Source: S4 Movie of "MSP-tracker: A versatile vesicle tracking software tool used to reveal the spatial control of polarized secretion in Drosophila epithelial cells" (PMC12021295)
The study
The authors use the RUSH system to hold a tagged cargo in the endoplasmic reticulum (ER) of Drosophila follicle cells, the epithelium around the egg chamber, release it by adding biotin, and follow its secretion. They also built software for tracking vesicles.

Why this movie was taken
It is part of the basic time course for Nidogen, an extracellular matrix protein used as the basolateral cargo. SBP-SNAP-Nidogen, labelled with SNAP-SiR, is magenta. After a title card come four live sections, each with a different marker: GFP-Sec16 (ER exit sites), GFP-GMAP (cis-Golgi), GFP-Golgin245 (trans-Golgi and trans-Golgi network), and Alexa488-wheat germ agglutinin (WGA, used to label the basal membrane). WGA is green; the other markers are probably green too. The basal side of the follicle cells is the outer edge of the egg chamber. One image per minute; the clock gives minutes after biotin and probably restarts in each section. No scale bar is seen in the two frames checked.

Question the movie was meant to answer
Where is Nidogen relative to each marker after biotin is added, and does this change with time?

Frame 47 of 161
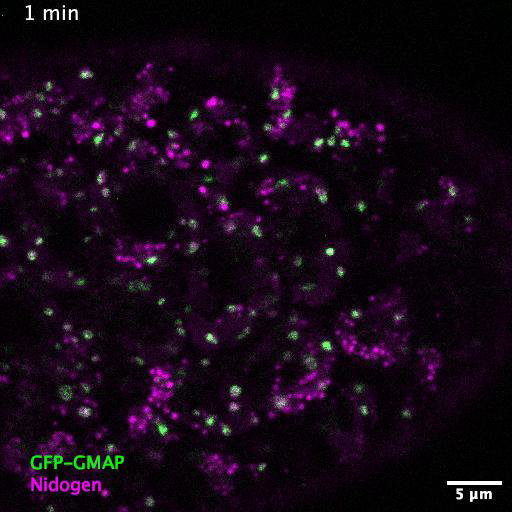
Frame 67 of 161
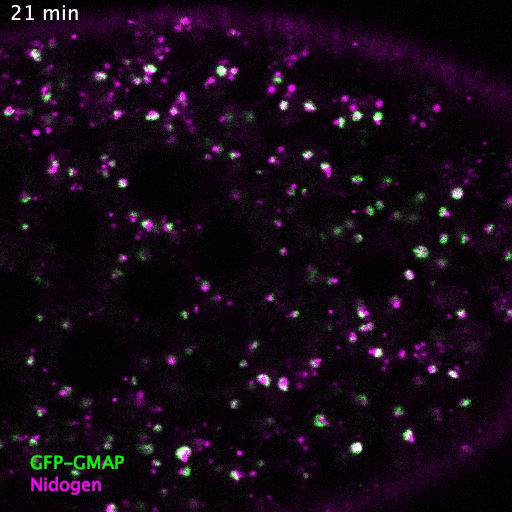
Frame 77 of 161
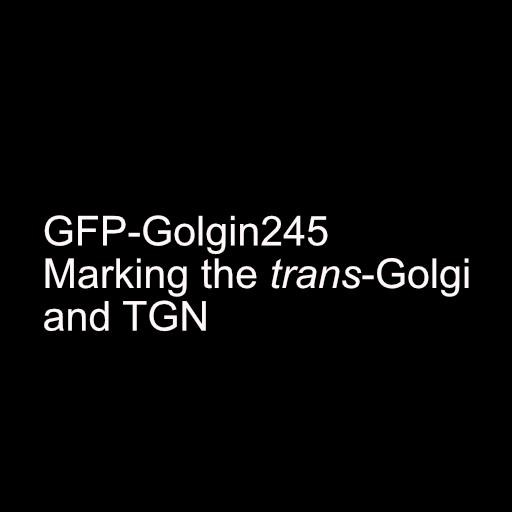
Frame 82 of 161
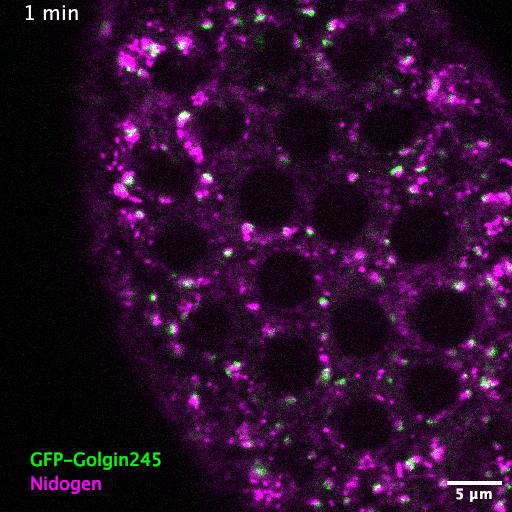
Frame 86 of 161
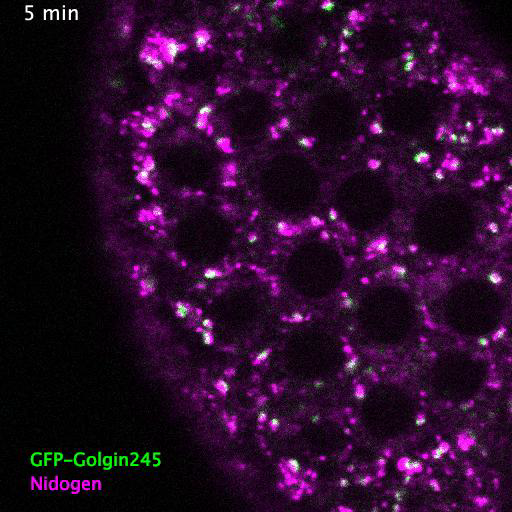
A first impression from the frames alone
A marker-free beaded Nidogen pool that disappears as the Golgi fills, possibly a pre-Golgi reservoir. Seen: at 1 min the brightest Nidogen in many cells is in clusters or chains of beads without GMAP (frames 47-55) or mostly without Golgin245 (frames 82-87). They thin out during the minutes when Nidogen rises at the Golgi marker. Endolysosomes would not be expected to empty on that schedule. Inference: these may be dense ER subdomains, hook-crosslinked cargo condensates or an ERGIC-like store that supplies the Golgi. If so, part of the wave comes from preconcentrated pockets rather than from a uniform ER haze. Departing carriers and drift remain possible.

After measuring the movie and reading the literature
Nidogen bead clusters outside the Golgi fade slowly
When a matrix protein held inside fly egg-chamber cells is released, some of it is already in clusters of small beads away from the Golgi, and in the samples where this could be followed the clusters faded mostly after the Golgi had begun to fill, so what they are and whether they feed it is not known.

No ER, ERGIC or lysosome marker and no pre-biotin frame exists for these samples, so the identity of the beads is untested.

What is seen: at the first minute after biotin, bright Nidogen lies in chains and clusters of small beads with little marker inside them. This holds in 4 of 4 Nidogen samples with an intracellular marker (GMAP, Golgin245 and, sparsely, Sec16 in S4; Rab10 in S7), one egg chamber each. In the GMAP section 54% of spot signal is off-marker at 1 min and 16% at 17 min, and the absolute off-marker signal halves. It falls in 3 of 4 samples, only temporarily in Golgin245, and rises in Sec16.

The timing does not support a main reservoir. In the GMAP section off-marker signal is flat for 9 min while Golgi signal doubles, and its loss is at most a third of the Golgi gain. In S7, 9 of 10 followed clusters kept at least 84% of their brightness at 14 min (7 of 10 kept 85% by off-Rab10 signal alone), while Rab10-associated Nidogen had risen more than fourfold by 13 min; all 10 were below 36% by 38 min. S7 drifts in focus, tracks are imperfect, and haze also falls, so the late decline is partly optical.

What are they? In the one S3 Fig egg chamber, some Nidogen clumps look free of Sec16 and Cad99c. The no-hook still shows few intracellular Nidogen puncta. Both suit dense ER pockets of retained cargo, which I put at about 40%. Endolysosomes with leaked Nidogen (25%) and stalled exit-site or intermediate structures (22%) stay open. The Cad99c movie shows no such clusters by eye, but the off-marker share of its spots is not consistently lower; only absolute counts differ, and these depend on display scaling. Cargo specificity is therefore suggested, not shown.

The paper plots high Nidogen-Sec16 overlap before biotin and attributes it to accumulation at exit sites. Its S2 Fig and Fig 7A show off-marker Nidogen at 0-1 min without comment that I found. The nearest opened paper reports RUSH cargo stalled at exit sites before biotin; procollagen ER condensates are also known. What remains new is only the off-marker, partly Sec16-negative placement in this tissue. Pre-biotin imaging with ER and Lamp1 markers would decide.

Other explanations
(1) Endosomes or lysosomes holding leaked or degraded Nidogen (about 25%). For: Nidogen is seen at the outer edge at the first minutes, leakiness was a concern to the authors, round beads and their persistence past 14 min suit it. Against: few puncta in the no-hook still; they do fade, though focus and bleaching could explain part. Not excluded.
(2) Exit sites or ER-Golgi intermediates just beyond the marker mask or out of plane (about 22%). For: 65% of Nidogen spot signal is at Sec16 at 1 min; high Sec16 overlap at time 0 in Fig 2H; RUSH cargo stalls at exit sites without biotin. Against: packed clusters are denser than Sec16 or GMAP units, and S3 Fig shows Sec16-negative clumps.
(3) Leaked post-Golgi carriers awaiting secretion (about 8%). Against: Rab10-negative early in the one movie; other carriers possible.
(4) Artefact as the cause of the apparent fading: drift, bleaching, display (about 5% as whole cause; a likely partial cause). The existence of the beads is not in doubt.

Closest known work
Nearest: PMC7390636 (opened): TNF and ManII RUSH cargo in COS-7 cells form puncta before biotin, often with COPII, read as stalled at exit sites. Same: preloaded puncta in a RUSH release. Left as new: in fly follicle cells, an ECM cargo in clusters that largely lack GMAP, Golgin245 and Rab10, with some Sec16-negative and Cad99c-negative clumps in one fixed image. PMC13255678 (opened): procollagen I condensates in the ER of human stellate cells, located at exit sites through TANGO1; same idea of concentrated ECM cargo, different place and no RUSH. PMC10939200 (opened): Rab10 and Rab8 basement membrane routes in follicle cells; passages read do not address a pre-Golgi pool. PMC8486381 (abstract only): Akita proinsulin ER condensates sent to lysosomes.

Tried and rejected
Rejected: that the pool supplies the early wave (sums too small, timing late). Mask growth as cause of the fall: off-area stays near 0.9. Saturation: off-marker at most 2.8%. Focus: steady in GMAP, not in S7. Cad99c control, against specificity: its off-marker fraction also falls and rises (Golgin245 0.67, 0.14, 0.40). At 1 min the off-marker share of peaks is 0.34, 0.43, 0.46 for Nidogen (Sec16, GMAP, Golgin245) and 0.25, 0.15, 0.50 for Cad99c; at the lower threshold 0.58, 0.50, 0.59 against 0.55, 0.35, 0.69. Only absolute counts (98, 134, 204 against 30, 15, 68) separate the cargoes in all three, and these depend on display scaling. Cluster detector failed on visible clusters. Failed or empty scripts: checks. Searches found no report of these clusters.

